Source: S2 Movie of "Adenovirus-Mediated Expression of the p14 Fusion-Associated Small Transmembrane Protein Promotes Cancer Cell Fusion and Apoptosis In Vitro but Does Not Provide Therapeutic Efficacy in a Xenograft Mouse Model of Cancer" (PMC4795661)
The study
The authors build E1- and E3-deleted adenovirus type 5 vectors carrying p14 FAST, a small membrane protein from a reptilian reovirus, and test what its expression does to cultured human cells and to tumours in mice. These vectors can replicate in 293 cells, which supply the missing E1 function.

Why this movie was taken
It is live imaging of 293 cells infected at an MOI of 1 with AdFAST/RFP, a vector encoding both FAST and monomeric red fluorescent protein, each driven by a CMV promoter. A separate movie shows the control vector AdRFP. Red marks RFP made from the viral vector; FAST itself is not labelled. The grey image appears to be transmitted light. Single panel, 20x objective, 37°C, 5% CO2. Images every half hour from 12 to 46 h post infection; the printed clock runs from 0 to about 34 h, so zero should correspond to 12 h post infection. No scale bar is given.

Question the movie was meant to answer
What happens over time to the shape, arrangement and red signal of 293 cells infected with a virus expressing FAST?

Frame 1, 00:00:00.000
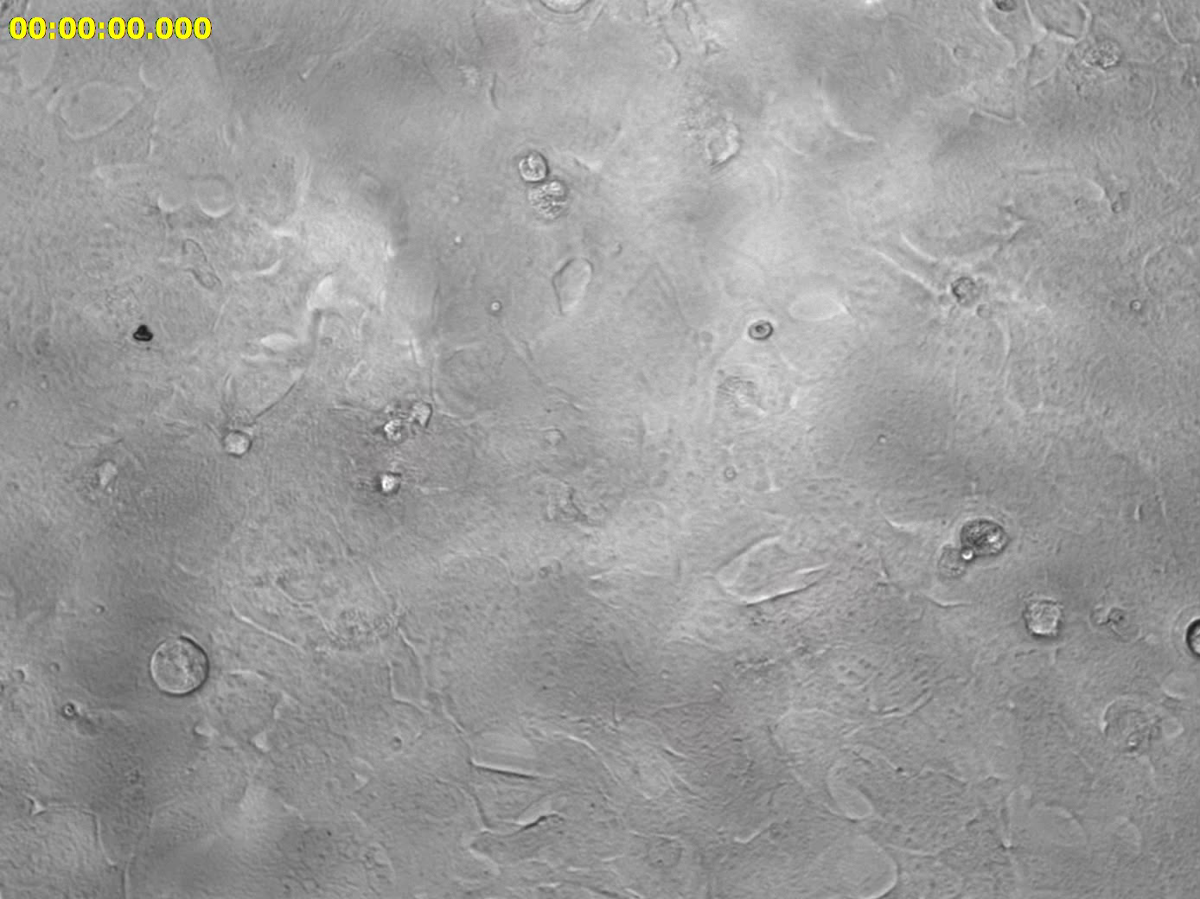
These 293 cells are human, adherent epithelial-like cells growing as a sheet, and their genome supplies the adenoviral E1 proteins that this vector lacks. Vector DNA that reaches a nucleus can therefore be both transcribed and replicated, so each infected cell can accumulate many copies of the two CMV-driven genes. RFP stays in the cytosol and reports vector expression. FAST, which is unlabelled, is known from other work to travel to the plasma membrane and fuse a cell with its neighbours, even if those neighbours are uninfected. At an MOI of 1, roughly a third of cells should receive no infectious particle, so the movie can test whether expression stays in single cells or spreads through shared cytoplasm.

At about 12 h post infection the cells still form a nearly continuous, flat, attached layer, with faint borders because thin, touching cells give little contrast. A few rounded, refractile or granular cells sit on it, probably dividing, loosely attached or dying cells, as in any dense culture. No RFP is detectable, so the reporter has not yet accumulated and matured to a visible level. That does not rule out low FAST expression, and borders this faint cannot exclude a few early fusions, but there is no obvious syncytium or widespread cell damage.

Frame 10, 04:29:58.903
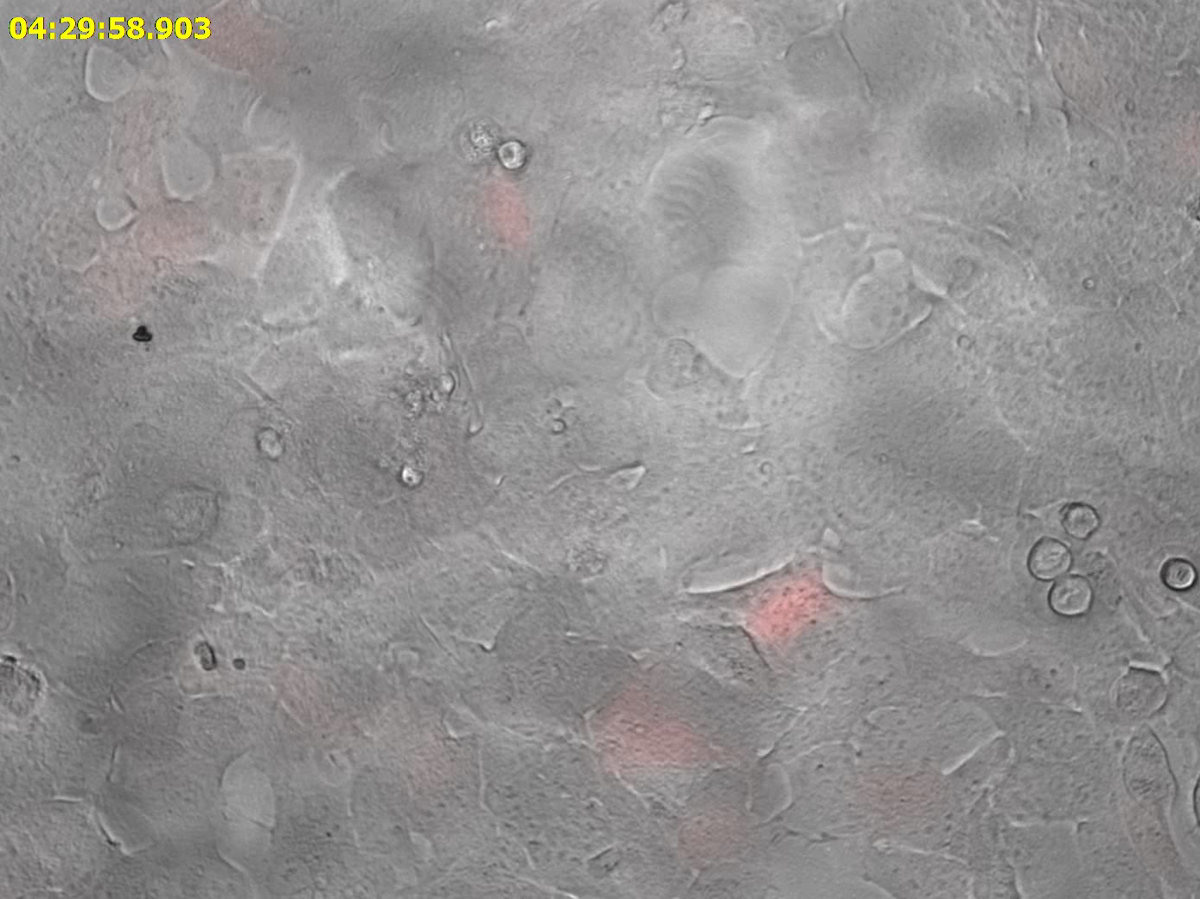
Infected 293 cells are now building up vector-made RFP, but at different times and rates. The brightest patch first shows faint RFP at about 1 h on the clock and intensifies steadily. A second follows by about 1.5 h, and weaker ones join from about 3 h, while most of the sheet remains dark. This staggering probably reflects how many genomes each cell received and when they became active; genome replication may be adding templates, though protein accumulation alone could produce the rise.

The brightest patch stays compact and sharply bordered, so its cytoplasm has not visibly spread into neighbours. The second widens between about 2 and 4 h, and diffuse RFP elsewhere spans several cell widths. Either could be early FAST-driven fusion diluting RFP through shared cytoplasm, or adjacent infected cells switching on; borders are too faint to decide. Smooth, shifting domes, perhaps blebs or fluid-filled blisters, also appear in RFP-dark areas, so they cannot be tied to FAST. The layer remains largely attached.

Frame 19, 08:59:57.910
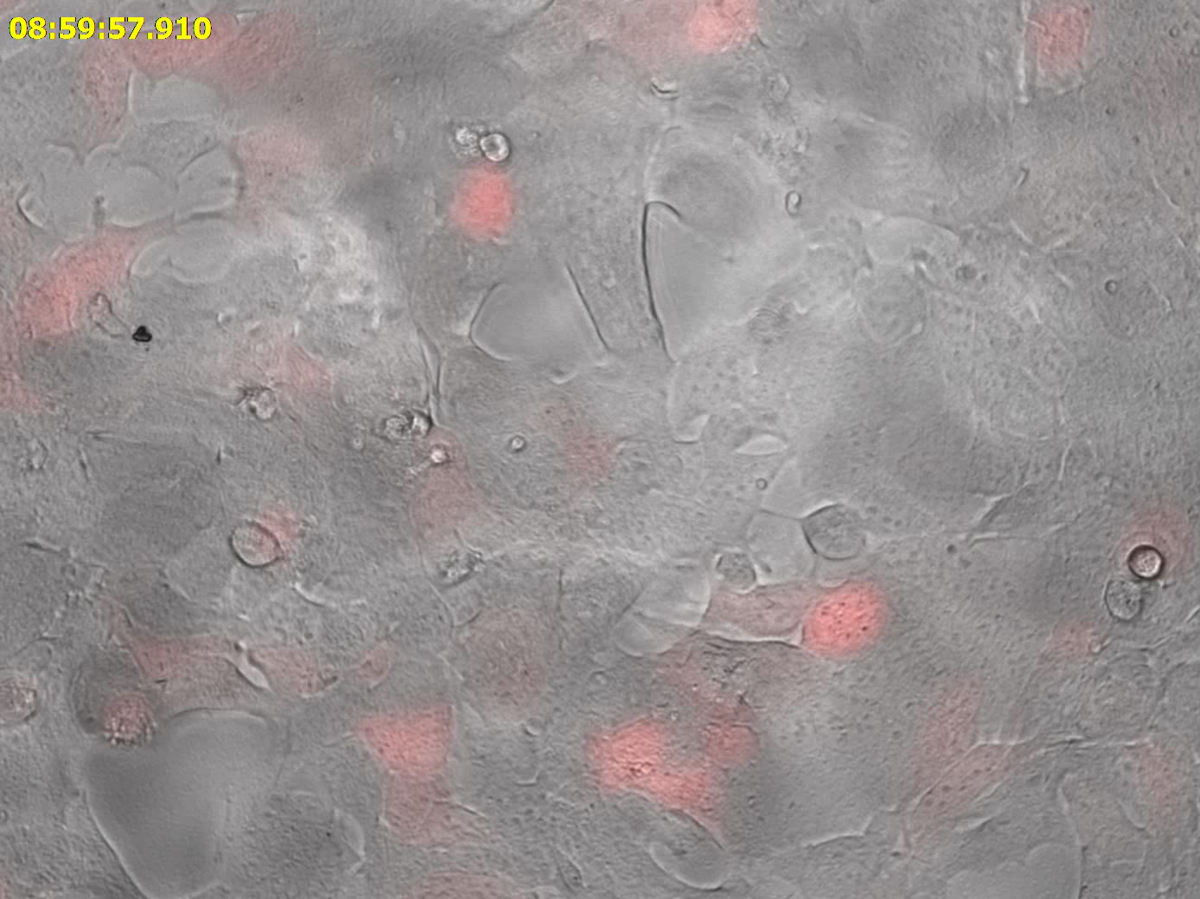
Vector expression is ramping up across the 293 sheet, with more cells crossing the detection threshold for RFP and the early expressers brightening. New RFP-positive cells appear far from the first ones, often singly, which fits independent infections switching on late better than one spreading syncytium.

The brightest cell changes from stretched to rounded by about 7 h, perhaps because its attachment weakens. A much dimmer RFP area borders it for about two hours. Cytosolic RFP should even out quickly through a wide fusion pore, so this lasting step suggests separate cytoplasms or only a restricted connection. The second patch draws in and brightens instead of continuing to dilute, weakening the earlier fusion reading.

On the brightest cell's other side, a wide, flat area loses most visible borders and by 9 h carries a very faint RFP, several times that of the dark sheet. A dilute early syncytium is possible there, but several weak expressers or stray light would look similar.

RFP-dark cells round up transiently, and one is followed within half an hour by a smaller pair, probably division. Smooth blister-like areas enlarge, still without a consistent link to RFP. No definite syncytium is visible.

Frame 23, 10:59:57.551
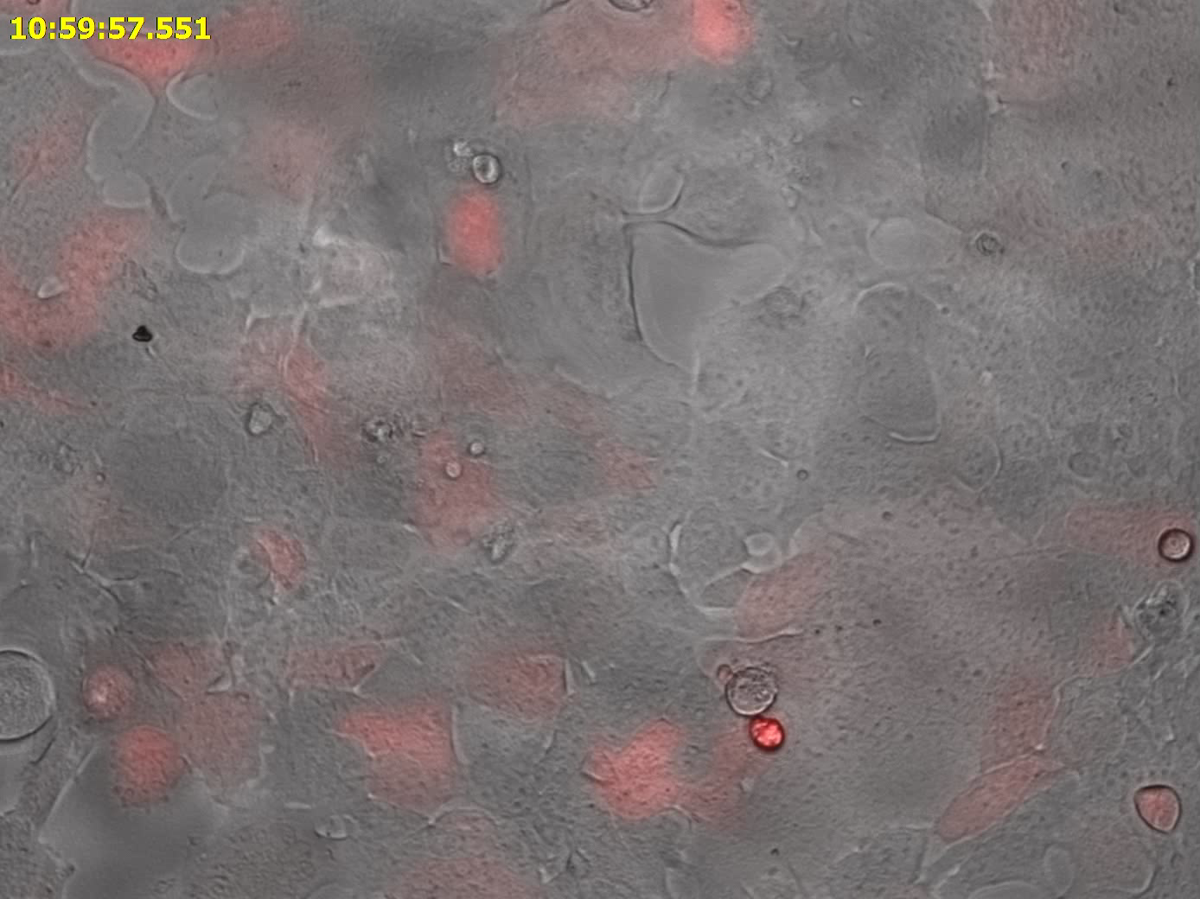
The first strong evidence of FAST-driven fusion appears now. Between about 10 and 10.5 h, the rounded, bright RFP cell loses its compact outline, and faint, nearly uniform RFP fills an adjoining flat area many cell widths across, with a fairly distinct upper edge. RFP around the former cell falls to about a third and RFP across the recipient area doubles, yet the total over donor and recipient changes by less than 1%. The existing protein has therefore been redistributed, as opening of a wide fusion pore would do; simultaneous switching-on would have raised the total. The recipient already carried a very faint RFP and showed few borders, so it probably included weak expressers or an existing syncytium. The dim neighbour remains distinct, apparently still separate.

A small, intensely RFP-positive sphere appears nearby at 10.5 h. It may be a contracting or loosened cell from the adjacent patch; that the bright cell simply shrank into it is possible, but would not explain the broad RFP. At the upper right edge, another RFP patch loses half its peak brightness in the same step while a wider haze rises around it, probably a second fusion. Other expressers stay compact, so fusion is patchy and abrupt.

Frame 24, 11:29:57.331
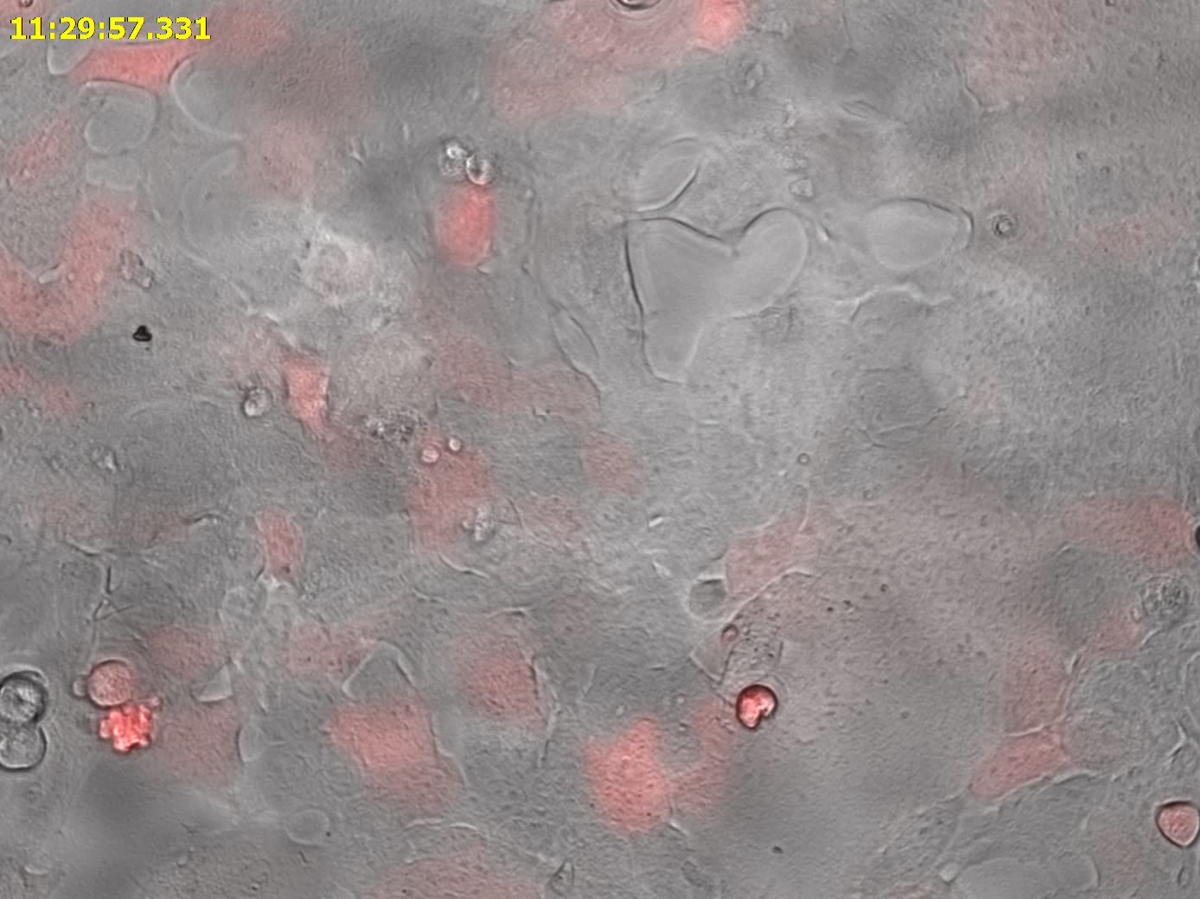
One RFP-rich 293 cell is blebbing vigorously, though whether it is dying cannot be told yet. The lower-left expresser was knobbly at 10–10.5 h and smooth at 11 h; within half an hour it has broken into a cluster of bright lobes, as expected when actomyosin contraction tears the cortex from the membrane. Having smoothed once already, it may be passing through reversible bleb cycles, although early apoptosis looks the same. Its RFP is probably brighter mainly because the same protein now fills less volume, and its retention suggests that the plasma membrane has not ruptured. FAST stress or viral load could be responsible, and this cell shows no clear sign of having fused first. Its dimmer, rounded neighbour stays distinct, with a small bleb.

Beside them, a large, round, RFP-dark cell becomes two touching spheres, almost certainly cytokinesis, so cells with little or no vector expression are still dividing.

The broad, faint RFP area persists without re-concentrating, supporting shared cytoplasm. The bright sphere at its edge, now notched, remains separate; it may be dying or only rounded and loosely attached. No new fusion is evident, and RFP-dark blister-like areas keep shifting.

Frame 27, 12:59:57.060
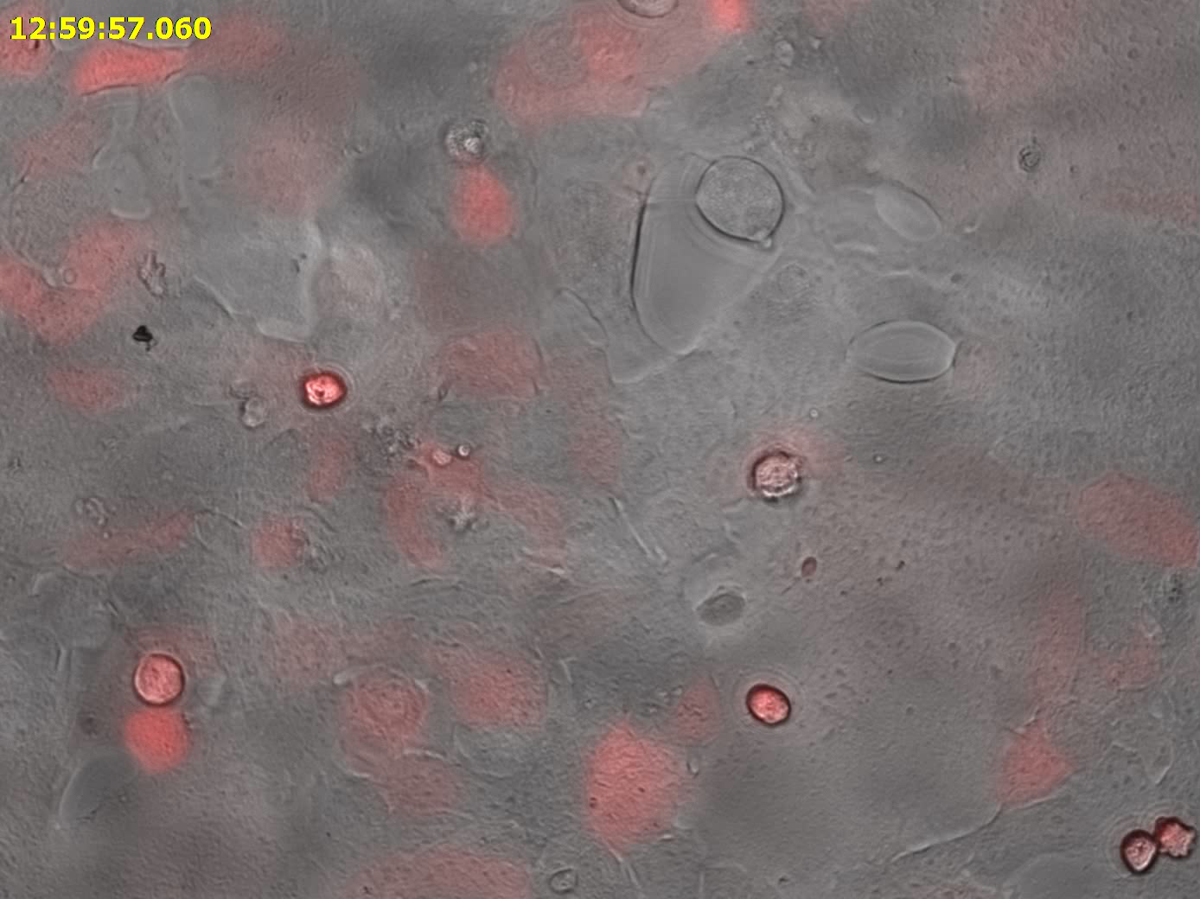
Fusion probably reaches the lower-left 293 layer in these 90 minutes. Between 12.5 and 13 h a dim RFP-positive cell under the rounded pair disappears as a separate patch; RFP at its site falls by more than half while a smooth, faint haze brightens in the layer below. RFP summed over the area hardly changes, so redistribution into a larger cytoplasm fits better than lysis. The step is small, and the bright cell shifting above it makes the reading less certain than at 10.5 h.

Other expressers lose their spread form. Left of centre, a stretched one rounds by 12 h, then condenses into a small, bright sphere that persists. Loss of adhesion followed by shrinkage fits early cell death, with RFP retention suggesting an intact plasma membrane. At lower right, one of two rounded expressers becomes lobed, probably by blebbing.

The blebs of the lower-left expresser have largely gone by 12 h and it becomes a smooth, larger, RFP-rich body, so its blebbing was reversible or it is now swelling. Its rounded neighbour keeps a separate outline despite contact, so touching is not enough for fusion.

The broad, dilute RFP area persists, its upper-left margin less distinct as a granular cell rounds up there. RFP-dark domes split, vanish and reappear rather than simply swelling, consistent with labile fluid pockets.

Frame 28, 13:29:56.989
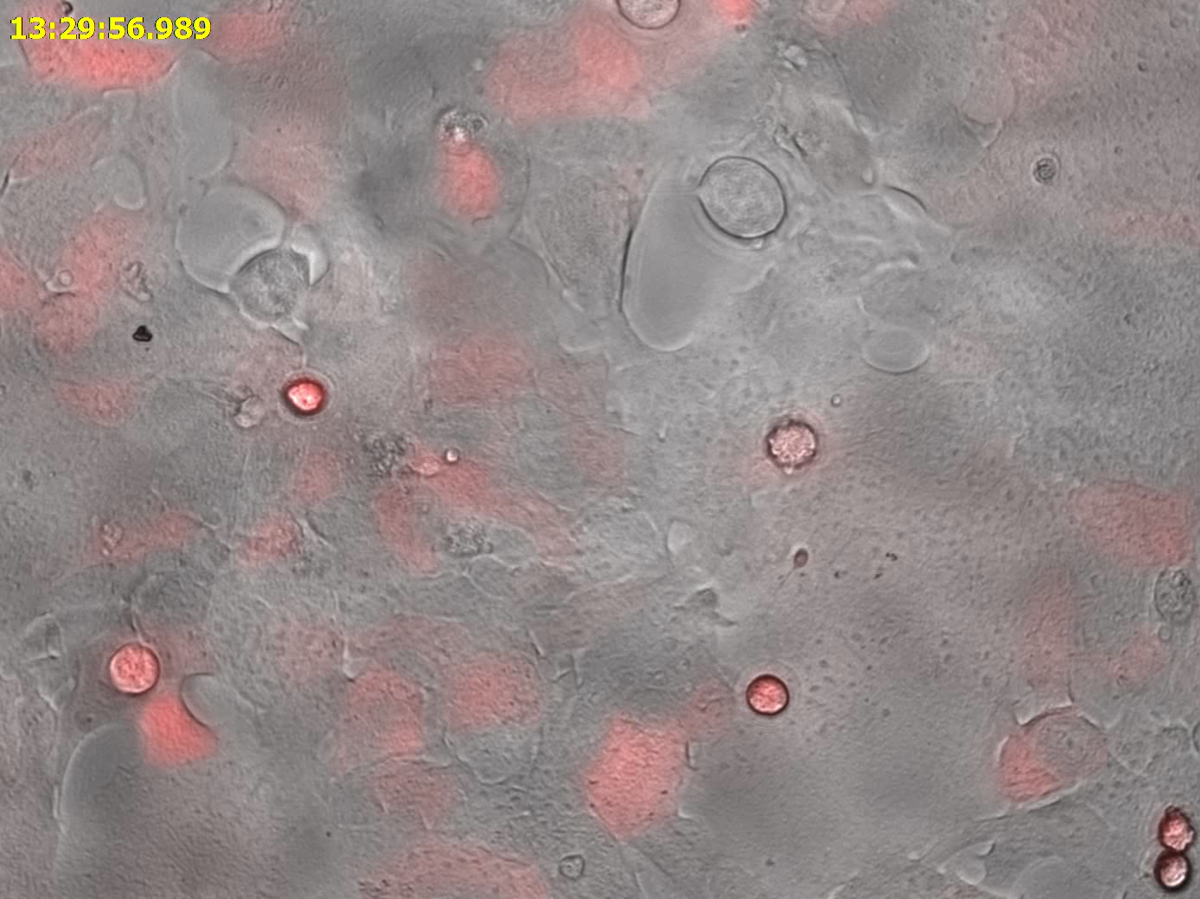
The 293 sheet is mechanically restless in this half hour, and the dilute RFP in its lower-left part is still spreading. RFP roughly doubles along the left of the layer from a very low level, with no single donor cell emptying, so gradual mixing through the new shared cytoplasm or rising expression could explain it.

The smooth RFP-rich body at lower left changes from round to angular, with a concave edge against a smooth, RFP-dark dome. A dying, shrinking cell would be unlikely to do this, which supports reversible blebbing. It may be re-spreading, or the dome, if it is a fluid pocket, may be pressing on it. The rounded expresser beside it stays separate.

At upper left, a granular, RFP-dark cell has rounded up among swollen domes; mitotic entry or loosened attachment could explain it. At lower right, a large, granular, weakly RFP-positive body has rounded against a brighter expresser, whose RFP now forms a crescent. That brightness step argues against a wide fusion pore, although overlap could contribute.

The small bright spheres keep their RFP, and the broad dilute area persists, so the earlier mixing has not reversed.

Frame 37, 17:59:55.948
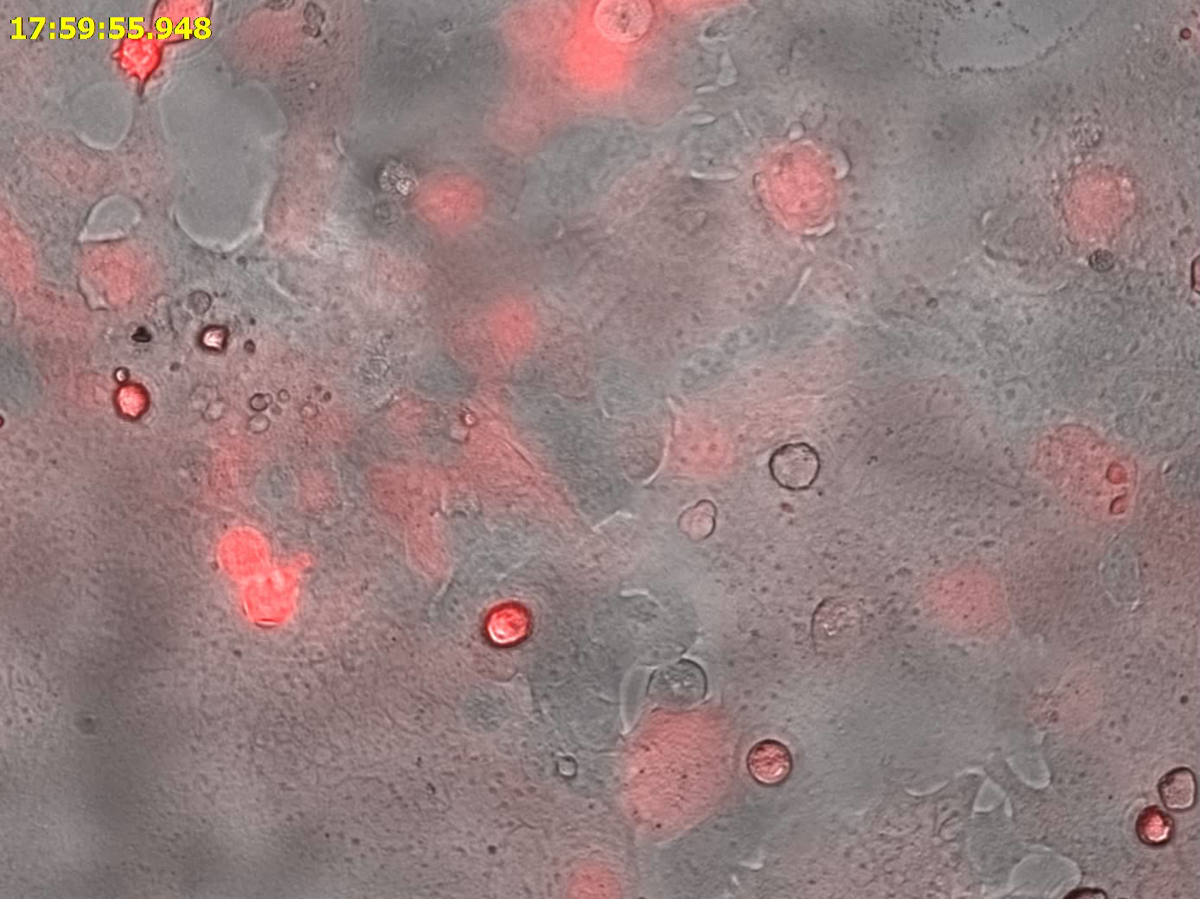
The 293 sheet is merging further, while separate RFP-rich cells keep losing attachment. Around the lower-left pair, borders and small RFP patches give way to a smooth, faint haze, and the connected area of diffuse RFP grows from about 4% to 60% of the field. FAST-driven fusion would both erase borders and dilute RFP this way. Rising expression or out-of-focus light may add to it, but sharply edged RFP-dark islands argue against a uniform background.

The mixing is not one-way. At upper right the haze loses more than half its RFP between 16 and 17.5 h while the layer is still spread, as a smooth expanse at upper centre, where domes collapse by about 16.5 h, gains RFP. Spread of RFP into newly joined cytoplasm could link the two; early membrane leakage at upper right is the main alternative.

Below centre, a flat expresser draws up by 15 h, is a bright sphere by 16 h, blebs at 16.5 h and then stays condensed, probably early death. At upper left another compacts and becomes lobed by 17 h. Small vesicles accumulate at left from about 16 h, perhaps shed from dying cells. The lower-left pair brightens and travels across the sheet, probably loosely attached; its cells touch again by 18 h, still as two bodies.

